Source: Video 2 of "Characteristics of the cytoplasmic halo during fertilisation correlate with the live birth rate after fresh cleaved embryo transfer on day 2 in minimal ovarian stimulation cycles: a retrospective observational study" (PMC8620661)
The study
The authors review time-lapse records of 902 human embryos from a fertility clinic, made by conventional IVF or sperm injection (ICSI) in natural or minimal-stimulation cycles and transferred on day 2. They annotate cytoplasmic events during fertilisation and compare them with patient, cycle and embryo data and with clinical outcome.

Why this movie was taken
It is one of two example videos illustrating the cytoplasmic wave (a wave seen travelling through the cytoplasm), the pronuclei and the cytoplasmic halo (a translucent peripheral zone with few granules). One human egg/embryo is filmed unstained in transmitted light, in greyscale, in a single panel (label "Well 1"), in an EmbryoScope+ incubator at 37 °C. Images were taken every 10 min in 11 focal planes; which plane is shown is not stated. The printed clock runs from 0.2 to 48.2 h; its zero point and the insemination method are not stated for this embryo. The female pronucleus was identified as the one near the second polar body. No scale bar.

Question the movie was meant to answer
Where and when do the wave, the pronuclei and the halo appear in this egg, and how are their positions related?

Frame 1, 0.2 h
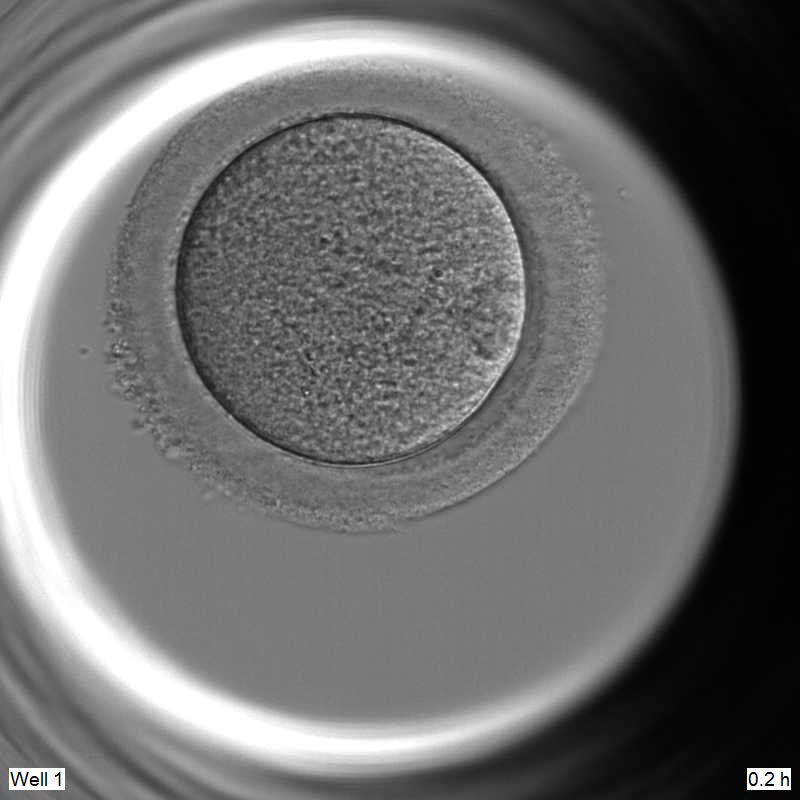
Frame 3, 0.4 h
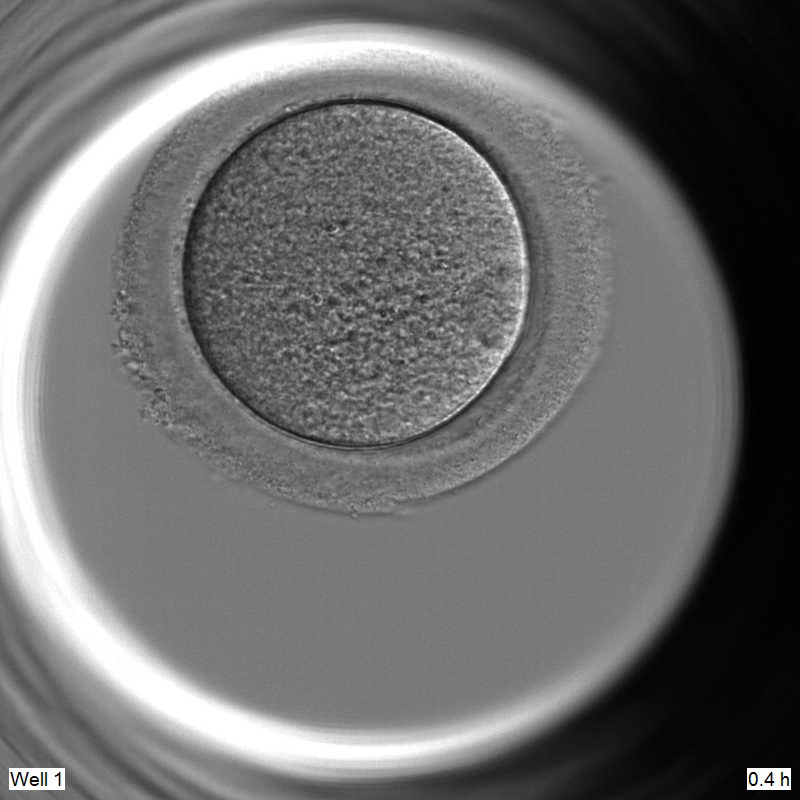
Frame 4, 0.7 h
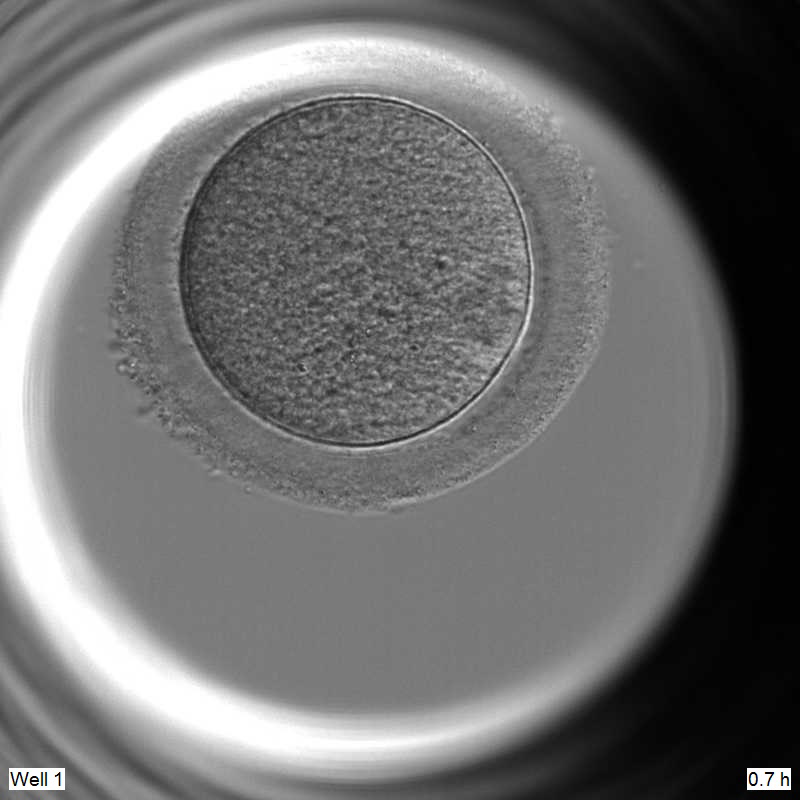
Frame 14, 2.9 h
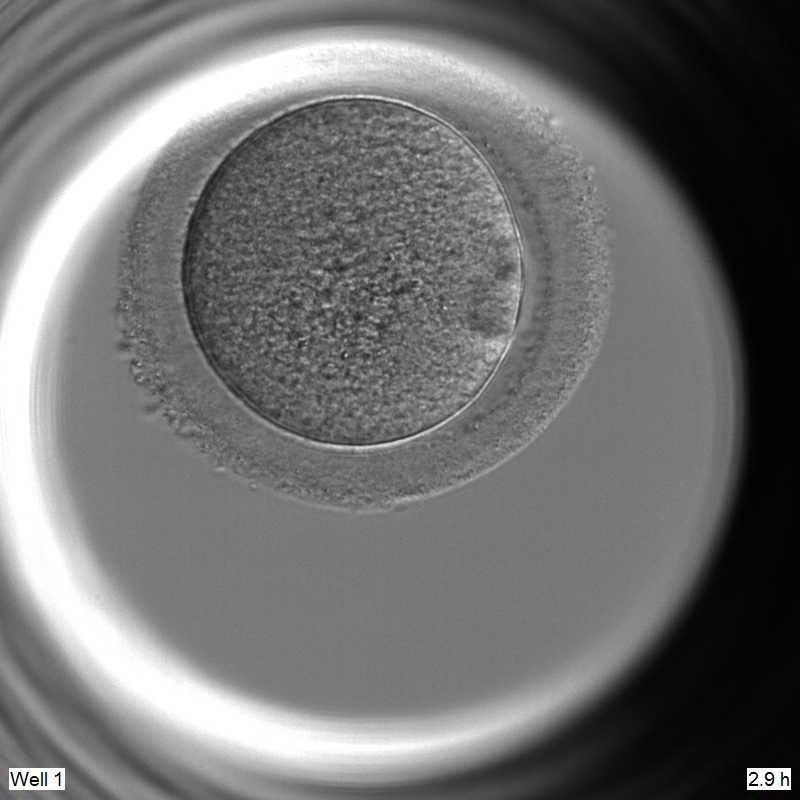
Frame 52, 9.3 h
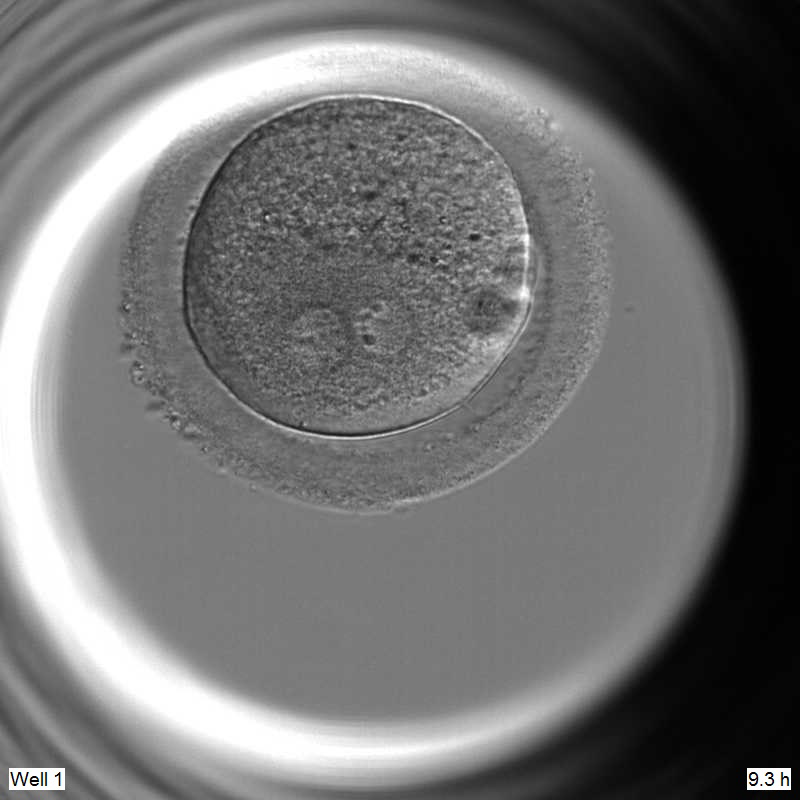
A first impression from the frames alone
The wave carries coarse granules away from the future pronuclear site, the reverse of simple inward aster transport. Seen: coarse granules are already denser in one half by 0.4-0.7 h. They cross the centre from about 2 h and collect in the opposite half by about 5.3 h, leaving fine cytoplasm where both pronuclei then appear. Known: dynein moves cargo toward an aster centre. Inference: if the sperm aster sits near the future pronuclei, these granules move away from it. They may be excluded by a growing aster, moved by plus-end transport, or pushed by cortical flow. The bias seen before polar body extrusion suggests the axis is set very early, perhaps by sperm entry.

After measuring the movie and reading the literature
Fertilisation wave clears granules from pronuclear side
In one filmed human egg, just after the second polar body forms, fine cytoplasm spreads from the half where the pronuclei will appear and coarse granules end up in the other half, which fits the cytoplasmic wave the authors already describe; a second egg shows a weaker version.

After fertilisation a human egg sheds a second polar body and forms two pronuclei. In between, its cytoplasm reorganises. The first reader saw coarse granules leave the half where the pronuclei appear and asked whether this reverses dynein transport towards a sperm aster.

What cannot be tested comes first. There is no microtubule label, only one focal plane, and the images are too far apart to follow single granules. Fewer dark spots are in plane during the wave, so some may move out of focus. The granules' crossing is inferred from redistribution.

The redistribution itself is clear in this egg. Coarse texture fell by about a quarter in the lower half, peaked in the middle, then rose by about a quarter in the upper half; the dark-spot centroid moved from about +0.15 to -0.35 egg radii. The well hardly drifted and zona texture was steady. The second polar body emerges at 3.1-3.3 h and the shift follows at 3.5-5.8 h, later than the reader's 2 h.

Where does the front start? An expanding clear zone fits best from the lower side at three filter scales and beats 10 of 10 shuffled sequences. But the variance explained is small, the pronuclear sites fit worse than the cortex beneath them, time-reversed data fit better, and the pre-wave window fits the opposite side, probably a baseline effect. The fit indicates a side at most; the direction in time rests on the centroid.

Video S1, the only other movie, agrees in part. Its granules begin centrally and shift away from the left, then partly return. Its pronuclei appear only slightly left of centre, and its front fit does not beat shuffling. So 2 of 2 eggs show a shift away from the pronuclear side; 1 of 2 shows a front that passes a test. The early bias before polar body extrusion is seen in 1 of 2 eggs and follows an egg shift and focus change; it does not show that sperm entry sets the axis.

The source paper already says that the wave starts at the male pronucleus's first position and extends to the opposite side, and that in this movie it is only partially extended. Rhesus zygotes show a similar wave. In frog extract organelles move outward with asters, so a missing central heap is no paradox. Later granules form an arc outside the pronuclear zone, which fits exclusion. Exclusion, cortical flow and plus-end transport remain untested. The phenomenon is known; interest is low.

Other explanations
1. Cortical actomyosin or bulk streaming: the low correlation in frames 15-26 shows rapid mixing but no resolvable direction. About 20%; untested.
2. Plus-end (kinesin) transport: not excluded; about 10%; untested.
3. Granules leaving and entering the focal plane: contributes, since the spot count dips by up to a third. It does not easily give loss below, a passing peak in the middle, then gain above, and zona texture was steady. About 15% as main cause.
4. Granules converging on an aster centre on the far side: disfavoured by pronuclei forming in the cleared half and by the main-egg origin fit, but the time-reversed fit shows that the front geometry alone does not rule it out. About 5%.
5. Axis set before polar body extrusion by sperm entry: early bias in 1 of 2 eggs, after an egg shift and focus change. Sperm entry and injection site unknown. Not supported.

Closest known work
Nearest opened: PMC8620661 (the source; opened): same movie, same wave, same start side and aster reading. Left as new: only the numbers for one egg and the question of transport direction.
PMC6814755 (opened at passages): occasional 'cytoplasmic wave' emanating from the growing sperm aster in rhesus ICSI zygotes; no granule measurement in the passages read.
PMC7759381 (opened at passages): frog egg extract, organelles move outward together with astral microtubules and actin, with a brief dynein-dependent inward burst at the aster edge; post-mitotic asters, different system.
Reference 13 of the source (not found in PMC, not opened): radial wave from the male pronuclear position, known here only through the citation.
PMC8713988 (opened at passages): zygote shape and cytoplasmic movement; the wave is not in the passages read. PMC13300789 (opened, searched for 'wave' and 'halo'; only reference-list hits). PMC7072840 (abstract only): sperm aster and pronuclear positioning.

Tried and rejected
First circle fit used a mis-set starting centre (discarded). PIV at 10-min spacing gave no reliable displacement during the wave. First origin fit picked an unphysical shrinking front from static shading. Refit with the time-mean removed was then tested by shuffling, reversal, other windows and filter scales: main passes the shuffle test, S1 does not; reversal fits better in both; the pre-wave main window gives a higher R2 from the opposite side; R2 in the main wave window varies from 0.03 to 0.18 with filter scale. A front speed of roughly 0.4-0.5 um/min, read by eye with an assumed egg diameter, is withdrawn. Spot conservation was inconclusive. Searches for an openly licensed measurement of granule direction in the human wave found none.

